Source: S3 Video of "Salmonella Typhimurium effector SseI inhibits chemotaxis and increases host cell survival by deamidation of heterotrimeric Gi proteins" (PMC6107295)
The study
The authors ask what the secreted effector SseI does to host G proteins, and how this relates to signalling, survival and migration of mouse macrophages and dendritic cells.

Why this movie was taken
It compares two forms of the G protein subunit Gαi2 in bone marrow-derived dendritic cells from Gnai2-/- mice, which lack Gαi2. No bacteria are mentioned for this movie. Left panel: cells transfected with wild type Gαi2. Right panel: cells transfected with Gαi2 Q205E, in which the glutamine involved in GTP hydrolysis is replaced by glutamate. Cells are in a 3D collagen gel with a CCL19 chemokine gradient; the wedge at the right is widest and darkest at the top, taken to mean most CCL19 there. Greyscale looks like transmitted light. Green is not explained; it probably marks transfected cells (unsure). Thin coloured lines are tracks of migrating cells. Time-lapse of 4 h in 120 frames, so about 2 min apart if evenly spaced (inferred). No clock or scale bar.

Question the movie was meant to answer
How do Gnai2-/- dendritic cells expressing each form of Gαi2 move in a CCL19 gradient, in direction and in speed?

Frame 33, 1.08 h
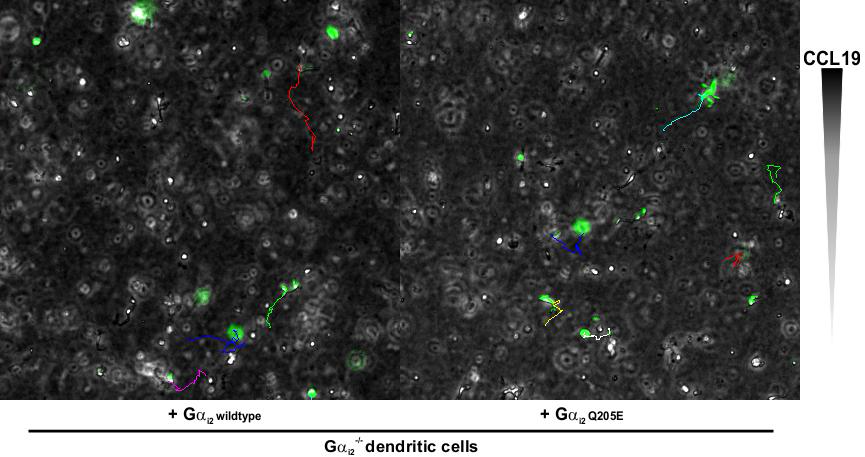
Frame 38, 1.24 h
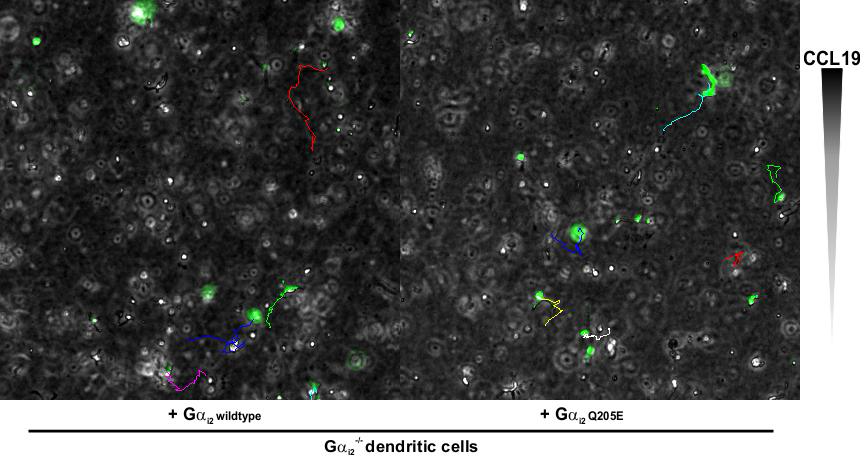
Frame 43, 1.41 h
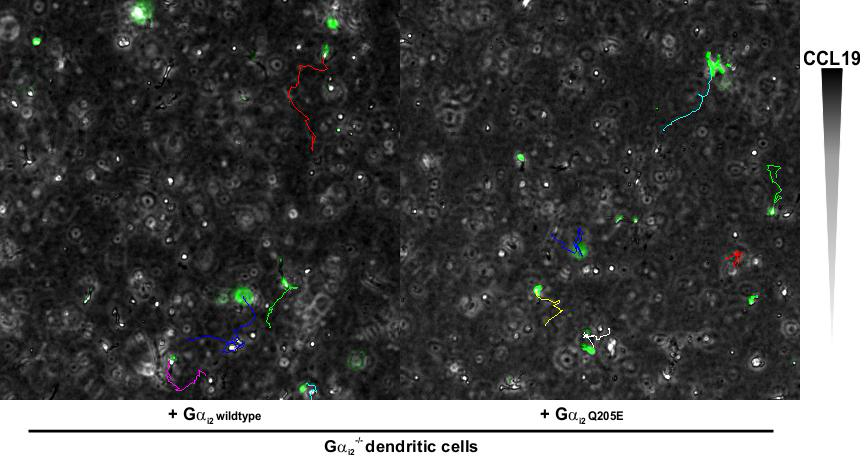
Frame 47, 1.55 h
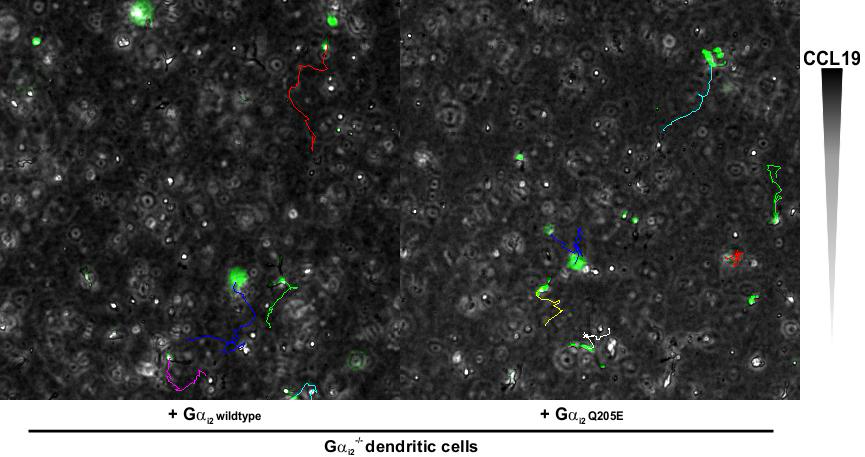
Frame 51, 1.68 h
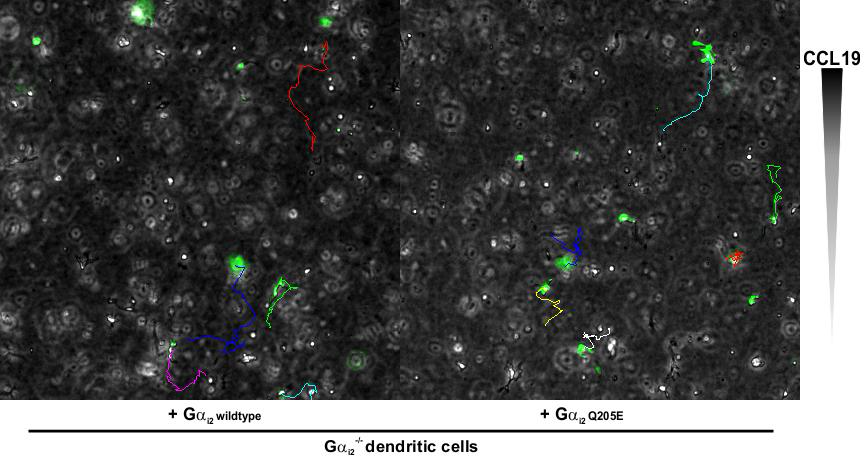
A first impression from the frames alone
Two marked wild-type bodies become one just before the best climb. Seen: at 1.24-1.41 h the rounded cell and a fainter blurred marked cell lie side by side. By 1.48 h there is one larger, brighter marked body, roughly midway between their former positions, and the neighbour is not seen again at its old place. A pale body in transmitted light trails the marked one at 1.58-1.71 h, and the long climb continues from here. Inference: the neighbour may only have moved above, below or out of focus. Engulfment, fusion, tight co-migration or a track handover to the neighbour are also possible. Dendritic cells can take up neighbouring cell material (established knowledge). The identity and shape of the best wild-type climber depend on this moment.

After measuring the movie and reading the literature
Two marked cells overlap, then probably part
In one event, a bright migrating dendritic cell and a dim marked neighbour look like one cell for a few frames; the likeliest reading is that one passed over or under the other, because a faint marked body shows up in its wake about half an hour later, but a single focal plane cannot prove it.

The decisive test, a z-stack with separate membranes and nuclei, cannot be run on this movie. Everything below rests on one event in one focal plane, and the cause is inferred.

A round, bright dendritic cell in the wild-type panel is approached by a dimmer, blurred marked cell. Over frames 38-43 they converge, and at frame 44 one body lies midway between them, larger and brighter than the climber just before. That part of the first reader's observation is right.

The change is short. Summed green falls from 48k to 29k by frame 49, and the outline shrinks back. Green cannot settle whether two cells were added together: the climber alone varies more than fivefold earlier, part of it is near saturation, and the codec removes weak green in square blocks. The joined outline is almost round, with no second lobe, which does not favour a resolved pair.

The statement that the neighbour is not seen again needs correction, with care. Pale transmitted-light material trails the climber from frame 48, and some stays behind. There, in frames 58-66, a faint marked body is seen first left, then right of the blue track. After subtracting the later baseline, seven readings exceed the highest of 96 ghost-control readings along the old path. A less strict earlier test did give one similar value near another green cell. The body fades by frame 68, and may be the neighbour or a third cell coming into focus.

The sister movie S2 shows that apparent merging can be followed by separation: 2 of 4 inspected candidates did so, one was a touching pair and one a branched single cell. My automatic counts are not rates; the detector did not recover the event studied here.

I therefore favour overlap at different depths, about 72%. Brief adhesion or partial uptake (15%) stays open; fusion or engulfment (6%), track handover (4%) and coincidental fading (3%) are less likely. The climber had been rising since about frame 37, before the join, so contact need not have started the climb. This was the first reader's own cautious alternative.

The passages and figures of the source paper that show this experiment give pooled tracks, chemotactic index and speed, from manual tracking, without mention of overlaps. Identity loss when cells in 3D gels come close is described in PMC3137636. What remains is a caution about one track, not new biology.

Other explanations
1) Contact with brief adhesion or partial uptake, then parting: 15%. For: contact in projection, round joined outline, trailing pale material. Against: nothing specific; simply not required. Untestable in one plane.
2) Whole-cell engulfment or fusion: 6%. For: round single outline; at frame 44 the total (48k) is close to the neighbour's earlier maximum (14k, frames 33 and 37) plus the climber at frames 41-43 (26-35k). Against: size and brightness revert by frame 49 and a marked body is seen in the wake. It survives only if that body is a third cell and the added green was lost or defocused.
3) Track handover to the neighbour: 4%. For: brightness jumps 33k to 48k and the centroid moves toward the neighbour at frame 44, so continuity is not proven. Against: the step is within the climber's range, the leaving body is bright and rounded like the climber, the neighbour was far dimmer.
4) Neighbour simply fades or defocuses, with coincidental brightening of the climber: 3%. Codec cutting of weak green (frames 36, 41, 43) and the climber's own swings make this possible; the converging paths argue against it.

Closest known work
Nearest opened: PMC3137636 (keyword passages), tracking of cells embedded in 3D volumes. Same: trackers collide when two cells come close, and it is then very difficult, even under user supervision, to say which is which; phase artefacts of neighbouring cells can reinforce each other. Differs: z-stacks and automatic tracking, not a marked dendritic cell pair in a chemokine gradient. Left as new: only that this particular track contains such a moment.
PMC6107295 (source, opened in passages): same assay, overlaps not mentioned.
PMC8161413 and PMC8850298 (listing only, a check, not opened): reviews of nibbling between immune cells, relevant to rival 1.
PMC6867896 (listing only, a check, not opened): fusion of infected T cells with myeloid cells, a different setting.

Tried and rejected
Summed green as a conservation test: inconclusive. Outline shape as a test for two bodies: came out as one round outline, against a resolved pair. Loose automatic merge/split counts, 71/71 in the main movie and 216/230 in S2: dominated by fragmented outlines, not used as rates. Stricter detector: 3 candidates in the main movie, 34 in S2, of which 25 were flagged as separating again. It is not a valid rate either: it did not return the frame-44 event as such; its main-movie hits at frames 37 and 97 involve the drawn green track and the frame-20 hit was not inspected; only 4 S2 hits were inspected, 2 of them clean. First ghost test lacked baseline subtraction and included spots near other green objects; the stricter version used 16 spots at 8 positions, leaving out frames 35, 38, 40 and the event site itself (50, 52, 54). Drift and repeated frames rejected. Searches for dendritic cell fusion or uptake of neighbours found no matching case.

